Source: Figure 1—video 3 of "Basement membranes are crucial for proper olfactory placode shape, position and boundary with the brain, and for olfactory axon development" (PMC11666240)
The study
The authors examine where laminin, a major basement membrane component, lies in the developing olfactory system of zebrafish embryos, and use a laminin γ1 mutant to test its role in the shaping of the olfactory placode (OP) and brain and in olfactory axon development.

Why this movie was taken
It is part of the basic description in embryos carrying reporters, not the mutant analysis. Laminin γ1-sfGFP, under its own promoter, is green. Membrane TagRFP (magenta) labels only some OP cells, with their axons, and some skin (periderm) cells, so that individual axons can be seen. Live confocal imaging, average projection of two z-sections 1 µm apart, one frame per 10 min, clock in minutes. Frontal view, dorsal up, lateral left; left side of the embryo only. A title card comes first; the caption implies more than one time-lapse in sequence. Coloured arrowheads were added by the authors. Scale bar 25 µm.

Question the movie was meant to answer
How do the laminin layers around the OP and brain, and the labelled axons, look and change over time where the two tissues face each other?

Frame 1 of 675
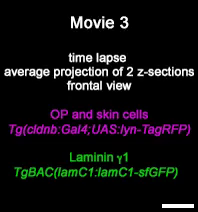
The olfactory placode (OP) is a cluster of neurons and their precursors lying between the skin and the forebrain, and its neurons must send axons across the tissue boundary into the brain. In zebrafish, earlier work shows that the cluster coalesces over roughly the second half of the first day, and that early axons lengthen partly because cell bodies move laterally while the axon tips stay anchored near the brain. Each epithelium can carry a basement membrane, a sheet in which secreted laminin trimers (α, β, γ) polymerise and bind integrins and dystroglycan on cells. The γ1 chain is shared by most laminins, so laminin γ1-sfGFP should report most of this sheet, plus any chain still inside the cells making it. Lyn-TagRFP, driven through cldnb:Gal4, outlines the membranes of some OP and skin cells, so single axons can be followed.

The two reporters together ask whether laminin separates OP from brain, and whether axons meet an intact sheet, a gap or one being remodelled. A gap where axons pass could be there beforehand or be opened by the axons or other cells; order in time would help distinguish these.

This frame is only the title card, so no tissue is visible and the starting state of the laminin and axons is still unknown.

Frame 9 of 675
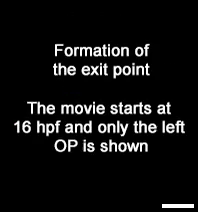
No tissue is visible yet, but the authors' card sets the stage: this sequence begins at 16 hpf in the left OP and follows the "exit point", presumably the place where axons leave the placode through its own laminin layer. Leaving the OP is a separate problem from entering the brain, because each tissue can have its own basement membrane and so its own opening.

In earlier zebrafish work, OP cells at about this age are still converging into a compact cluster, and axon growth is only beginning. Starting here should therefore show whether laminin γ1 first forms a continuous sheet that is later breached, or assembles around a site that was never closed. The first would suggest local proteolysis, displacement or stretching of the sheet; the second would suggest that early axons or cell contacts keep laminin from assembling there. "Formation" in the title does not decide between them.

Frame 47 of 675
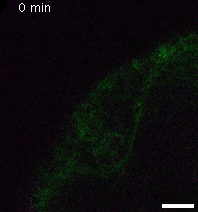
At 16 hpf the brain already has a thin laminin sheet facing the OP, while the OP itself has none that can be recognised. Laminin γ1-sfGFP forms a faint but essentially continuous medial line, about three times brighter than the brain tissue behind it, which curves on under the ventral cells. One smooth line along the brain is what a neuroepithelial basement membrane should look like, and in another embryo of this study the brain sheet is continuous from about 17.5 hpf.

Around the lateral and superficial OP the signal is broad and grainy, without a crisp edge. It probably includes chains still inside cells making laminin, or trimers secreted but not yet polymerised, though tissue autofluorescence could add to it when the reporter is this dim.

Only one medial line is resolvable, so an OP sheet pressed against it cannot be excluded. Lyn-TagRFP is barely detectable and no axon can be made out, which does not exclude unlabelled ones.

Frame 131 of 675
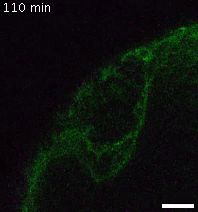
The OP is now building its own laminin sheet inside the brain's existing one. Over 110 min laminin γ1-sfGFP brightens gradually and the grainy haze gives way to sharper lines, as expected if secreted trimers polymerise on cell surfaces faster than they are lost. The medial line along the brain stays continuous throughout and becomes roughly 1.6 times brighter, so that sheet is being reinforced rather than started.

Ventrally, a faint band early on has become a crisp arc under the OP, separate from a deeper line that runs on from the medial one. The deeper line is therefore probably the brain's sheet, and the two enclose a pocket that perhaps holds mesenchymal cells. Medially, small dark spaces appear along the OP side of the line from about 70 min, so it looks double in places, hinting at a second sheet forming there. The superficial side is still patchy, apart from an edge near the corner where OP, brain and skin meet.

No labelled axon is detectable, so weak stretches cannot yet be linked to axon exit; they may simply be unfinished.

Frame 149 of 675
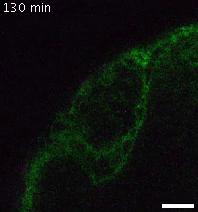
The OP's laminin coat is still closing, and the layer between OP and brain is resolving into two sheets. About midway along the medial side, laminin γ1-sfGFP runs as two strands around a small dark space. The split persists over these 20 min and is clearer now, which strengthens the idea of separate OP and brain basement membranes, although a fold or a cell wedged between them could look similar.

Just below the dorsal corner, the medial line was weak or interrupted and is now bridged by a thin strand. The superficial patches are also merging into a fainter, more continuous edge. Both fit continued laminin deposition, so that dorsal weak spot was probably unfinished rather than an axon exit, though a slight shift in focal plane could contribute. Laminin is densest at the corner itself, where several tissue surfaces meet.

Still no labelled axon is detectable, and no stable opening stands out.

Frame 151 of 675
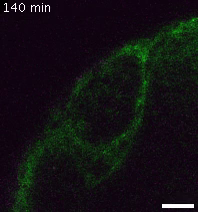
The laminin layer beneath the dorsal corner still spans the OP–brain boundary. At the corner, laminin γ1-sfGFP narrows into a compact wedge that runs straight into the thin strand bridged earlier, which has brightened further. This supports the view that the weak spot there was unfinished sheet rather than a stable opening.

Midway down the medial side, the two strands and the dark space between them have merged into one thicker band. This is a poor place to read biology, however: the Lyn-TagRFP background steps up abruptly at this time point while the head shifts and the ventral arc blurs, so the imaging was probably restarted or rescaled at a slightly different plane. The tissues pressing together, or a cell leaving from between them, could look the same, but neither is needed.

The ventral pocket persists between the OP and the deeper line, so OP and brain sheets remain distinct there. No labelled axon or exit opening is detectable yet, and later gains in Lyn-TagRFP should not be compared directly with the dimmer start.

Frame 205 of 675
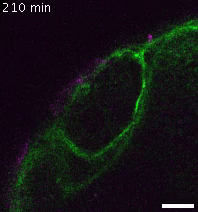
The OP is consolidating its own basement membrane, fastest on the sides facing the brain and the ventral pocket, but the two stretches have not fully joined. Laminin γ1-sfGFP first brightens as a short streak midway along the medial side, then over about an hour extends into a thin line that runs down toward the sharp ventral arc. Probably more trimers are polymerising into the sheet and cells are compacting it, though a sheet turning edge-on to the optical plane would also sharpen. Where the line meets the arc, laminin stays dim, at about 30–45% of the less bright flank by 190–210 min. It may be unfinished, tilted, or kept thin by something there.

A fainter band runs on the brain side of the streak and remains distinguishable for most of this interval. This fits two sheets, with the OP sheet becoming the brighter one here.

The superficial side lags, staying patchy with a small hooked fold of laminin. Lyn-TagRFP now shows outside the laminin, where it most likely marks periderm. No labelled axon is detectable.

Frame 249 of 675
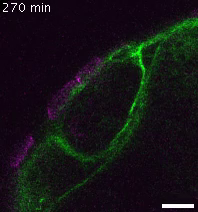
The OP and brain are now visibly bounded by two separate basement membranes. Next to the dorsal corner, a dark space appears on the brain side of the OP sheet and clears over about an hour into a wedge some 15 µm across, roughly cell-sized, as a thin strand of laminin γ1-sfGFP lining the brain resolves. Migrating cells, perhaps neural crest, could be pushing in there, or the tissues may be drawing apart; unlabelled cells and fluid look alike here. The sheets stay closely apposed farther down, then part again around the ventral pocket, whose brain-side line has sharpened.

The dim site where the OP's medial and ventral stretches meet has not filled in. Its flanks sharpen, yet laminin there stays at roughly 30–50% of the weaker flank over a few micrometres, making it a candidate exit point. Persistence over an hour favours a place where the sheet never fully assembled, although sheet tilt is still possible.

Superficially, laminin near the corner also splits into two strands, probably skin and OP sheets separating. Lyn-TagRFP strengthens in the skin, and a faint haze in the ventrolateral OP may mark its first labelled cells. No axon is visible.

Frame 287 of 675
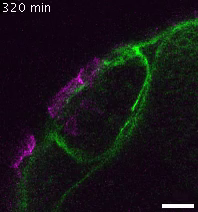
The OP's candidate exit point is opening wider. The dim site midway along the medial side never matched its neighbours; through 290 min it is a notch of about 3–5 µm, and from 310 min laminin γ1-sfGFP there spans a clear break of about 7–9 µm between two sharp ends. Fainter laminin on the brain side continues past it, so the brain sheet is apparently not breached there. The sequence suggests two steps: the OP sheet assembled around a site that stayed thin, and the site then widened, by local loss, displacement or stretching. Part of the sheet tilting out of this thin optical section could look similar, but breaks span several sections in a z-stack of another embryo from this study.

Lyn-TagRFP now outlines one ventrolateral OP cell and faintly marks a second. From the second a faint stub about 10 µm long points medially by 310–320 min, probably the start of a process. It stops well short of the gap, so unlabelled pioneer axons there remain only a possibility.

Near the dorsal corner, the OP bulges toward the brain and narrows the lower part of the wedge. Superficially, the two laminin strands surround a small dark space that then fills with signal, so skin and OP sheets are no longer clearly separate there.

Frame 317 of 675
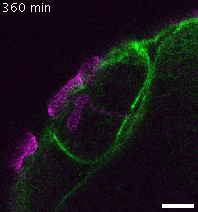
The gap in the OP's basement membrane now has a labelled axon pointing into it, which makes exit point the best reading. The Lyn-TagRFP stub on the more dorsal of the two labelled OP cells is joined by separate pieces along most of the remaining path at 340 min, and by 360 min the process is nearly continuous for about 30 µm, reaching the break in the laminin γ1-sfGFP line. From 340 min faint label also lies just beyond the break, between the OP and brain sheets and as far as the brain-side laminin, well above the level elsewhere along that boundary.

Because the distal pieces and the label outside appear together while the cell brightens, the axon probably existed already and became visible as reporter accumulated or it entered the optical section. In earlier work OP axon tips contact the brain wall from the start and pioneer axons run along it by about 20 hpf (PMC5561127). The gap's appearance before the labelled axon therefore does not prove that the gap formed first.

The gap stays about 6–8 µm wide, with sharp laminin on both sides. This argues for a local opening rather than general loss, and makes sheet tilt less likely. Brain-side laminin still seems to continue past.

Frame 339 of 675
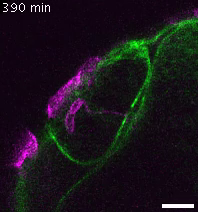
The labelled axon stays engaged with the exit point while its cell body drifts away. Over 30 min the Lyn-TagRFP process becomes more continuous and still passes into the break in the OP's laminin γ1-sfGFP line, while its cell-body end and the bend near it shift about 4–5 µm laterally, mostly by 380 min. The neighbouring labelled cell moves about 3 µm the same way, but the OP sheet at the exit moves less than 1 µm. OP cells are therefore probably shifting away from a fixed exit, which would lengthen the axon from the rear, as described in earlier zebrafish work (PMC5561127). Cell shape change or a slight change of focal plane could contribute.

The bright part of the axon does not advance. Faint label persists beyond the break, up to the brain-side laminin, and may be its thin distal end or other axons only grazing the section.

The break persists without a clear trend in width, at roughly 6–10 µm, so the sheet is neither sealing nor tearing further. Only one labelled axon is seen within the OP, so unlabelled axons may share the exit. Brain-side laminin still runs past without a clear gap.

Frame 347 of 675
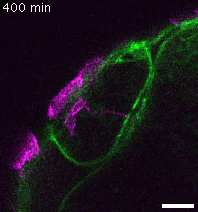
The OP's exit point holds steady over this 10 min step, with the labelled axon still engaged in it. The bright Lyn-TagRFP process again reaches the break in the laminin γ1-sfGFP line, and axon and sheet edges shift together slightly as the tissue moves, as expected if the axon is anchored there. The break is roughly 6–8 µm wide, within the scatter of earlier time points, so it is neither sealing nor widening. Faint label continues beyond it toward the brain-side laminin, but no single process can be followed there.

The upper labelled cell now tapers smoothly into the axon's base and is easier to tell from the cell below, which strengthens its identification as the axon's source. Its body shows no clear further lateral movement and does not spring back, so this step adds no further lengthening from the rear.

Superficially, a small dark space reappears within the thick laminin near the dorsal corner, with a thin strand on its OP side. Skin and OP sheets may therefore still be separate there, though a small focal shift could reveal such a pocket.

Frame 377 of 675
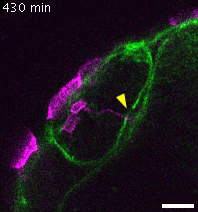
The labelled axon's path through the OP's exit point has become plain. Faint Lyn-TagRFP lay beyond the OP's laminin γ1-sfGFP line before; from about 410 min a brighter trace connects to the axon itself, and by 430 min it is a bright hooked end some 4 µm long just outside, with fainter label continuing to the brain-side laminin. The axon may have grown or thickened there, or turned into the optical section as reporter accumulated, so this is not a reliable time of exit. Brain-side laminin still runs past without a clear break, so leaving the OP does not yet mean entering the brain.

The authors' arrowhead marks the break, which supports the exit-point reading. It varies between about 5 and 8 µm in width, and the axon hugs its ventral edge, leaving room for unlabelled axons.

The axon also changes from nearly straight to wavy, while its cell body rounds up and stays at its more lateral position. A strong pull from the rear therefore seems unlikely now; the axon may have slackened or lengthened, or neighbouring cells may be bending it.

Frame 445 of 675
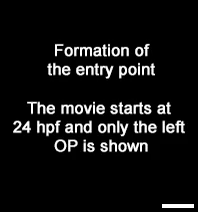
The system shows nothing new here: the first sequence is held at 430 min, about 23 hpf, and then a card opens a second one at 24 hpf, following the "entry point", presumably the opening in the brain's own basement membrane. The exit-point sequence therefore ends with the labelled axon through the OP sheet, its bright end just outside and fainter label reaching the brain-side laminin γ1-sfGFP, which lacks a clear break.

Treating exit and entry separately supports the two-sheet reading and suggests that axons cross two barriers, perhaps one after the other. The start times alone do not prove that order, and this may be a different embryo, so the same axon cannot be assumed to continue.

The brain sheet will now be the one to watch. A break appearing in a continuous line would favour local loss, displacement or stretching, whereas a break present from the start would leave its origin unseen. Whether labelled axons wait at intact laminin or arrive at an existing opening would help too, although unlabelled axons could get there first.

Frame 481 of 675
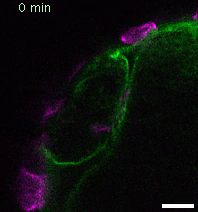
At 24 hpf labelled axons have apparently left the OP but are held outside the brain. A Lyn-TagRFP process in the ventral half of the OP reaches its medial edge, then the labelled path turns dorsally and climbs about 30 µm, flanked on the brain side by laminin γ1-sfGFP and on the OP side by a fainter, broader band. The axons therefore probably run between the two basement membranes, so exit and entry would be separate steps at different levels. It could be one axon or a small bundle.

The brain sheet has no convincing opening yet. Beside the axons its laminin is fairly continuous, and where the path ends dorsally, signals overlap too much to tell contact from entry. No label is seen inside the brain.

The sheets part clearly near the dorsal corner and around the ventral pocket, further supporting two membranes. The superficial OP laminin still looks incomplete laterally. The axons' outgrowth happened before this sequence, so how they took this route is unseen.

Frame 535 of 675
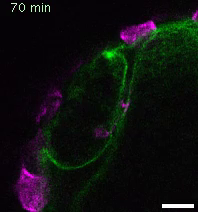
Labelled axons appear to be pausing between the two basement membranes rather than entering the brain. The dorsal end of the Lyn-TagRFP path does not advance over 70 min. From about 20 min its membrane gathers into a compact bright spot, now forked, roughly 8 µm ventral to where label first reached. This could be a growth cone probing locally, a looped or partly retracted axon, or several axons crossing the thin section. One arm touches the laminin γ1-sfGFP of the brain sheet, where overlapping signals could hide a small opening, but no label lies beyond it.

At the base of the path, the labelled process inside the OP becomes a rounded outline about 11 µm wide by 20 min and remains so. It is probably a neuron's cell body lying right beside the exit, and the likely source of an axon in this path.

The two sheets now stay visibly apart farther ventrally, almost down to the bright spot, and the brain's thin line can be followed toward the dorsal corner. This supports axons travelling in a real space between tissues. The OP sheet's brief buckle at 20 min straightened again, so it is flexible, or the focus shifted. Ventrolaterally, OP laminin brightens and extends up the superficial side, which fits continued closure of its coat there.

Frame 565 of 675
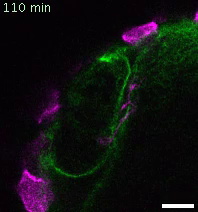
Labelled axons have resumed advancing, and the brain's basement membrane is losing its clear outline beside them, making this the first candidate entry point. From 80 min a faint Lyn-TagRFP process extends dorsally from the earlier bright spot, between the two sheets. By 100 min it ends in a bright, growth-cone-like tip some 15 µm farther on, and at 110 min the tip bends medially and sends fine extensions past where the brain sheet had been.

Beside the bright spot, brain laminin γ1-sfGFP falls by about half between 70 and 100 min and then stays low, while the OP sheet opposite and the brain sheet just ventrally hold their level. Local degradation or displacement of laminin is possible, but the line also blurs farther dorsally, so sheet tilt could contribute. Axons lay beside this stretch before it faded, which shows they were there first but not that they caused the loss.

Meanwhile the OP's ventral border and the labelled cell body slide about 6 µm ventrally, while the bright spot and the overlying skin stay in place. Axons held near the entry would thus be lengthened from the cell-body end too. Farther ventrally, some label seems to lie on the brain side of a remaining laminin strand.

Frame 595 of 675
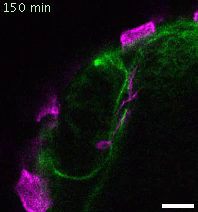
Labelled axons are now probably crossing into the brain through a persistent opening in its basement membrane. From 120 min a Lyn-TagRFP process becomes a steady oblique branch, and by 150 min it slants from the OP sheet past the line of the brain sheet, its tip several µm beyond. It crosses just dorsal to where a remaining strand of brain laminin γ1-sfGFP stops abruptly. That sharp ventral edge, stable for about 40 min, makes a local entry point more convincing than sheet tilt, although the dorsal edge remains indistinct.

The dorsal process extends roughly 9 µm farther, gradually over these 40 min, hugging the OP sheet and then passing the point where the two sheets meet below the corner wedge. Whether it is inside the brain or still between the tissues is unclear. The separate directions suggest several axons or a branched one.

The OP sheet beside them stays continuous, so laminin loss remains selective. The labelled cell body at the path's base brightens and drifts a few µm farther ventrally with the OP's ventral border while the crossing stays put, so the stretch of axon between them continues to lengthen.

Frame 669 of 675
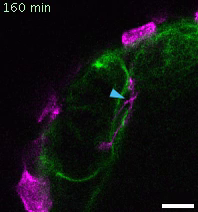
Labelled axons now converge on the brain's entry point, which the authors' arrowhead marks where I had placed the opening. The oblique Lyn-TagRFP branch still crosses there, with its tip little changed. A second process, only faintly traced at 150 min, now runs continuously along the brain side of the remaining laminin γ1-sfGFP strand and meets it. That supports the earlier hint that some label lies beyond the strand, though whether this axon pierced the strand farther ventrally or lies over it in the thin section is unclear.

The bright part of the dorsal process ends about 9 µm short of its former reach and is thicker, with a faint trace beyond. It may have partly retracted, but the OP sheet also broadens and the cell outline at the path's base dims, so a focal shift could explain this.

The sequence ends here, showing selective loss of clear brain laminin around axon arrival, but not which came first.

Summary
OP neurons send axons to the brain across two laminin-containing basement membranes. At 16 hpf the brain side already carried a thin, continuous laminin γ1-sfGFP line, while laminin around the OP was faint and grainy. Over the next 2–4 h an OP sheet sharpened inside it, fastest medially and ventrally, as expected if secreted trimers polymerise there. The sheets parted early around the ventral pocket and by about 250 min near the dorsal corner. One site on the OP's medial side never filled: it stayed at about 30–50% of the weaker flank from about 190 min and widened to about 7–9 µm by 310–330 min (about 21 hpf). A labelled axon became visible leading to it at 340–360 min, with faint label already outside, and a bright end lay just outside by 430 min (about 23 hpf).

The second sequence, perhaps another embryo, began at 24 hpf with labelled axons already running dorsally between the sheets. They paused for about 70 min, then extended from 80 min. Brain laminin beside them fell by about half between 70 and 100 min, and by 120–160 min Lyn-TagRFP processes crossed there, probably into the brain. Meanwhile the OP and a labelled cell body slid about 10–12 µm ventrally, mostly after 70 min, lengthening the stretch between exit and entry.

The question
The movie answers the question partly. The layers change from a brain sheet beside diffuse OP laminin (frame 47) to two sheets (frame 249). Each then shows a local opening used by labelled axons: exit from the OP (frames 249–377) and entry to the brain (frames 565–669). Laminin stays sharp beside the exit and along the OP sheet opposite the entry, which argues against general loss. The exit looks like a site left thin during assembly and then widened, before any labelled axon was seen, but that axon probably existed earlier and most axons are unlabelled. At the entry, brain laminin was a nearly continuous line with labelled axons beside it before it faded. Cause and mechanism remain open, and two thin z-sections cannot exclude sheet tilt or prove full entry.

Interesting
First, exit and entry lie about 30–40 µm apart, with labelled axons running between the sheets (frames 481, 669). The paired membranes could act as a guiding corridor. I am fairly confident of the route, but not of guidance; three-dimensional imaging and local laser disruption of one sheet could test it.

Second, label paused for about 70 min before advancing as the brain laminin faded (frames 535–565). Axons may wait for an opening or help make it. My confidence is low, since axons could move out of section. Dense axon labelling at finer time resolution, axon ablation and protease inhibition would help separate these.

Third, the exit site stayed thin while its flanks assembled, and the break then stayed roughly 5–10 µm wide with sharp edges for over an hour after the labelled axon appeared (frames 205–377). Early axons or cell contacts might keep laminin from assembling there and hold it open, or its rim might be stabilised. I am moderately sure of its persistence. Ablating axons before and after the sheet forms and watching for closure, with photobleaching of laminin γ1-sfGFP at the rim to measure turnover, would test this.

